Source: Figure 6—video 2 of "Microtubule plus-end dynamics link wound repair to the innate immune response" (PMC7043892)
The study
The authors use a short 405 nm laser pulse (1–3 s) to wound the lateral part of hyp7, the large syncytial epidermal cell of living young adult C. elegans immobilised with levamisole. They film what happens inside the cell afterwards and ask how wound repair and the innate immune response are related.

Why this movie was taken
SNF-12 is an SLC6-family protein needed for the epidermal immune response. Before wounding it is found in clusters at the apical surface of hyp7. The worm carries the transgene col-12p::SNF-12::GFP; no RNAi treatment is stated. Single greyscale panel, bright = SNF-12::GFP. According to the caption an asterisk marks the wound site; a small yellow mark near the centre is probably this, and a faint bluish mark beside it is not explained. The clock shows time after wounding [min:s], from 06:54 to 09:58, over 141 frames (about 1.3 s apart, worked out from the clock). There is no pre-wound frame. Scale not stated.

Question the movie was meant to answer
How, if at all, do the position and movement of SNF-12::GFP clusters change around the wound and farther away during these minutes?

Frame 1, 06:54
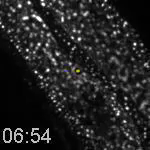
Hyp7 is a syncytium that covers most of the worm, with its apical membrane lying directly beneath the collagen cuticle it secretes. SNF-12, a multi-pass membrane protein of the SLC6 transporter family, sits at that surface. In earlier work it acts with the STAT-like factor STA-2 to switch on antimicrobial peptide genes after infection or injury. Wounded hyp7 is also known to raise calcium and to close the damage with actin, while its cortical microtubules could provide tracks for moving membrane cargo. The movie asks whether SNF-12 stays anchored or moves once the cell is injured, and whether any movement is directed toward the wound.

Nearly seven minutes after the laser hit, hyp7 still holds SNF-12 in many separate puncta across the surface, so the injury has not dispersed them everywhere. Near the marked wound the protein forms a fainter, finer haze with few large clusters, though the marks hide part of it. A dark strip running along the body axis toward the wound has few puncta and is probably the seam or a seam-hyp7 border. Elongated SNF-12 structures lie beside it, and dim loops on the other flank may be membrane compartments. Without a pre-wound image, none of these can be called wound-induced, and one frame cannot show motion.

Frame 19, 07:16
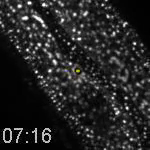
SNF-12 stays mostly anchored over these 22 seconds, but clusters around the wound on its near flank creep toward it. The punctum just lateral to the wound moves inward by about two-thirds of a cluster width, and the elongated clusters along the dark strip and the small ones beyond the wound along the body axis shift by a third to a half. Puncta along the body edge and across the opposite flank largely hold their places, which argues against the whole worm sliding. Microtubule-based transport could move SNF-12 this way, but so could a local pull on the cortex as the wound closes; displacements this short cannot separate the two.

Farther from the wound, the string of bright clusters beside the strip now reads as a more continuous rod, so neighbouring clusters have probably drawn together or fused, though a small focus change could contribute. The dim loops persist but alter their outlines, as expected of flexible membrane compartments. The fine SNF-12 haze at the wound persists, with no clear build-up of large clusters yet.

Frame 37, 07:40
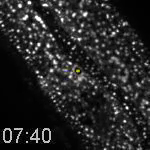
SNF-12 is now beginning to build up at the wound margin, while most of the hyp7 surface keeps its anchored pattern. The haze beside the wound, on the side away from the dark strip, condenses into brighter patches: one punctum strengthens from about 07:28 and stays bright, and the neighbouring signal thickens into a partial rim. Part of this gain is general, because distant puncta brighten too, probably as the surface comes into better focus: since 06:54 the wound region has gained about 20% and distant regions about 10%. The excess is therefore still modest, but the change from haze to discrete patches points to local gathering, by recruitment, by clustering, or by tissue drawn up at the closing wound.

The punctum just lateral to the wound creeps about half a cluster width closer again, but the body-edge puncta barely move. Supply is therefore probably short-range so far, by microtubule transport or cortical pull. Farther along the strip, the rod shortens from its far end while its near end holds its place, so it is compacting rather than travelling as a unit. The loops on the other flank persist but blur.

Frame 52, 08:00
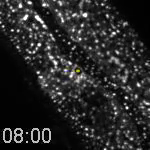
SNF-12 keeps gathering around the wound, but slowly, and the clusters beside it converge without long runs. The rim on the side away from the dark strip stays bright and tightens: its strongest patch edges inward and lengthens, and the neighbouring patch separates into brighter strands. On the flank between the strip and the wound, puncta now form a more continuous file leading to the margin. A punctum also strengthens beside the wound from about 07:53, although the mark partly covers it.

Body-edge puncta level with the wound now shift slightly inward, while those farther along the edge show no matching shift. Such a local, graded displacement fits a cortical pull on membrane-anchored SNF-12, perhaps from actin-driven closure, but short microtubule-based steps could look the same, and a slight roll of the worm is not excluded.

Farther away, the rod stops shortening and the loops persist, so neither shows progressive remodelling now. Most of hyp7 retains its punctate pattern, so there is still no cell-wide migration.

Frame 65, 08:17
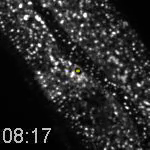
SNF-12 continues to concentrate at the wound margin, and clusters on the near flank keep closing in by small steps. The strongest patch of the rim thickens and brightens beside the wound, and its neighbour gains signal while edging inward. The file of puncta along the strip advances slightly toward the wound, as does the lateral punctum. Body-edge puncta level with the wound shift inward even less, and those farther along barely move.

This inward movement, weakening with distance, again fits cortical tension drawing membrane-anchored clusters inward, although short microtubule-based steps remain possible. No cluster makes a long, fast run that would favour motor transport.

Farther away, the rod resolves into a rounded cluster followed by separate beads, which weakens my earlier suggestion that its clusters had fused; they may only have been closely apposed or blurred by focus. Most puncta across the opposite flank stay in place, so recruitment is still local.

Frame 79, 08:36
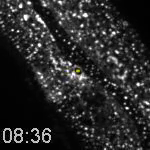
SNF-12 clusters are still being drawn into the wound margin, as fast as at any time so far, while those already there reorganise. On the near flank the puncta leading to the wound draw into a more continuous, branched file and advance by up to a cluster width in these 19 seconds. Beyond the wound along the body axis, a small cluster also closes in on the rim. The strongest rim patch stays beside the wound, and its neighbour sharpens from a hazy mass into a short bright strand. Total signal near the wound rises only slightly, so these arrivals add little net protein yet. Body-edge puncta level with the wound now barely move, so the pull or transport is concentrated nearer the margin. The steps remain slow and steady, which fits a drag on the cortex at least as well as motor runs.

Between that file and the body edge, puncta that formed a loose loop progressively line up into an oblique row running across the body axis. They may be following cuticle furrows or attachments between the epidermis and cuticle. Circumferential microtubule bands are less likely, because those are reported to be absent from the adult lateral epidermis (PMC10010689). Neither is labelled, and no punctum clearly runs along the row.

The distant beads again look like a continuous rod, so their apparent separation was not a lasting change. The opposite-flank loops sharpen into a hook and a branched form, perhaps partly through focus, while most puncta there hold position.

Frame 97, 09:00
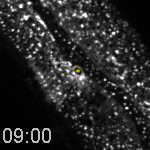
SNF-12 becomes denser at the wound while the inward movement of its clusters slows to about half. The gain is local, because distant regions do not brighten over the same interval. The strongest rim patch becomes more compact, while its neighbour loosens from a bright strand into smaller spots. On the near flank, the branched file shortens: its part away from the wound fades and its wound-side end forms a denser bar beside the margin. Body-edge puncta level with the wound nearly hold their places, so the movement is now mostly confined near the margin, by a cortical pull or short microtubule-based steps. A punctum beyond the rim brightens and creeps half a cluster width toward the wound. No cluster can be followed on a long run into the wound.

The oblique row between that file and the body edge opens gaps and becomes beaded, but its main puncta keep their places along the same line. The alignment therefore outlasts the continuous look, as expected if something fixed beneath or above the membrane holds these clusters in register.

On the opposite flank, the hook opens into a straighter, beaded strand while the branched form beside it persists. This suggests a flexible, possibly tubular membrane compartment changing shape, though focus may contribute. Most distant puncta remain anchored.

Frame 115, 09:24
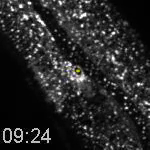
SNF-12 becomes denser immediately around the wound. The rim on the side away from the dark strip fills in, as the strongest patch broadens and joins signal on its lateral side into a nearly continuous crescent. On the near flank, the bar beside the margin shortens into a compact knot: its wound-side end stays bright while the link to the puncta behind it breaks up. Inward movement is slower than before, and body-edge puncta nearly hold their places, so rearrangement is confined near the margin. A drag on the cortex or short microtubule-based steps could both do this, and no long runs appear.

A diffuse SNF-12 haze also builds just beyond the crescent, along the body axis, where the background rises by more than a third. The bright punctum beside it moves only slightly inward. A fainter, smooth signal also spreads along the body edge roughly level with the wound, so the haze is not confined to the rim. It may be protein in vesicles too small to resolve, or membrane lying slightly below focus as the surface deforms; the second site makes deformation or focus more plausible. The haze shows no clear flow into or out of the rim.

Farther away, the rod thins in the middle, leaving a bead at its wound-side end, but most clusters remain anchored.

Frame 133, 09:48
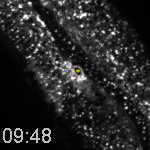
SNF-12 stays concentrated at the wound, and its clusters there keep regrouping rather than simply piling up. The crescent on the side away from the dark strip divides again into a compact lateral spot and a larger patch, so its near-continuity did not last. On the near flank, the knot broadens into a rounded cluster beside the margin. Body-edge puncta show no shared inward movement, so there is no flank-wide pull. The bright punctum beyond the rim, however, creeps another third to half of a cluster width toward the wound, so slow inward movement continues close in. No long-range delivery is evident.

The diffuse SNF-12 signal just beyond the crescent strengthens further and is brightest near the rim at the end. It could be unresolved vesicles or membrane deformed out of focus; it shows no directed flow.

Farther from the wound, the oblique row of puncta between the file and body edge still keeps its line across the body axis, and fine parallel streaks show nearby. In an unwounded worm of this study, SNF-12 puncta also form regular circumferential rows at the body edge, so an ordered pattern tied to cuticle furrows or cuticle attachments is probably part of the normal surface and not a response to the wound. No punctum clearly travels along the row.

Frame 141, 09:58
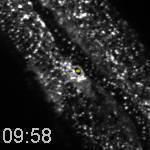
SNF-12 holds its concentration around the wound in these last ten seconds, with only local regrouping. On the side away from the dark strip, the compact lateral spot of the rim stretches into a short bar beside the larger patch, which stays bright. On the near flank, the rounded cluster loosens into smaller spots without leaving the margin, so these are probably shifting assemblies of small clusters. Body-edge puncta hold still, and the haze beyond the rim persists without directed flow.

The oblique row of puncta on the near flank keeps its place, as it has since it formed, which fits clusters held in register by the cuticle or its attachments. Faint curved strands also become clearer on the opposite flank near the strip, perhaps membrane tubules coming into focus.

By ten minutes, SNF-12 has become about half again as bright around the wound, against a rise of less than a fifth in distant regions, through slow inward creep of nearby clusters. Most distant clusters remain anchored. Microtubule transport and a pull from actin-driven closure both remain possible; distinguishing them would require labelling or disrupting each. In C. elegans this closure relies on actin polymerisation and is negatively regulated by myosin (PMC7855202), so a contractile purse-string should not be assumed.

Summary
Hyp7 is a syncytium, so a local wound must be handled within one large shared cell. SNF-12, an SLC6-family protein at its apical surface, is required for the epidermal immune response. At 06:54 SNF-12 sits in discrete clusters across the surface, with only a fine haze at the wound. From the first 20 seconds clusters on the near flank creep inward, both from the body-edge side and along the body axis from both directions, and by 07:40 a partial rim forms. Between 08:00 and 08:36 the rim brightens and a file of clusters along the dark strip draws up to the margin. After about 08:36 inward movement slows to half or less but does not stop: one punctum beyond the rim creeps throughout, covering about two cluster widths in three minutes. From 09:00 SNF-12 also regroups at the margin, while a haze grows beyond it along the body axis.

Many distant clusters keep their places, but some large, round ones become smaller or streaky, and the whole field first brightens and then dims slightly, so focus probably contributes. A pull from actin-driven closure or microtubule transport could supply the wound; neither is labelled.

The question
SNF-12 clusters near the wound move toward it slowly, at roughly a tenth to a sixth of a cluster width per ten seconds until about 08:36. The movement weakens with distance and is near zero far along the body. Signal around the wound rises by about 50% from 06:54 to 09:58, against 17% on the opposite flank and 4% far along the near flank, so the gain is not explained by the general brightening. Small puncta in the dark strip hardly move, which argues against whole-worm drift. Farther away, I saw no sustained migration toward the wound, but some clusters become finer and less regular. In an unwounded worm of the same study, clusters largely keep their places over 80 seconds.

The movie answers the question partly. Local recruitment is clear; the distant change is less certain because of focus. Events before 06:54, the driving force and any immune consequence are not shown. The unwounded worm supports a link to wounding, but one wounded worm without a pre-wound image cannot measure it.

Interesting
1. SNF-12 gathers mainly from the near flank, with little arriving from across the dark strip. If the strip is the seam, its junctions may block movement within the apical membrane. The asymmetry is fairly clear; the cause is a guess. Wounding at different distances from a labelled seam border would test it.

2. Near-flank puncta line up obliquely across the body axis by 08:36 and keep that line to the end, even when gaps open in it. Regular circumferential rows are also present at the body edge of an unwounded worm, so the order is probably normal. Cuticle furrows or cuticle attachments are likelier guides than circumferential microtubule bands, which are reported to be absent from the adult lateral epidermis (PMC10010689). Confidence is moderate. Imaging SNF-12 with a furrow collagen and tubulin, in z-stacks, would test this.

3. Diffuse signal beyond the rim rises weakly from about 08:17 and strongly after 09:00, when its background is already well above the start; by 09:58 it is nearly three times the first level. A fainter haze also spreads along the near body edge. SNF-12 could be entering small vesicles, or the surface could be deforming out of focus. The haze is clear, its origin uncertain. Endosomal and plasma-membrane markers, with unwounded controls for focus and bleaching, would separate these.

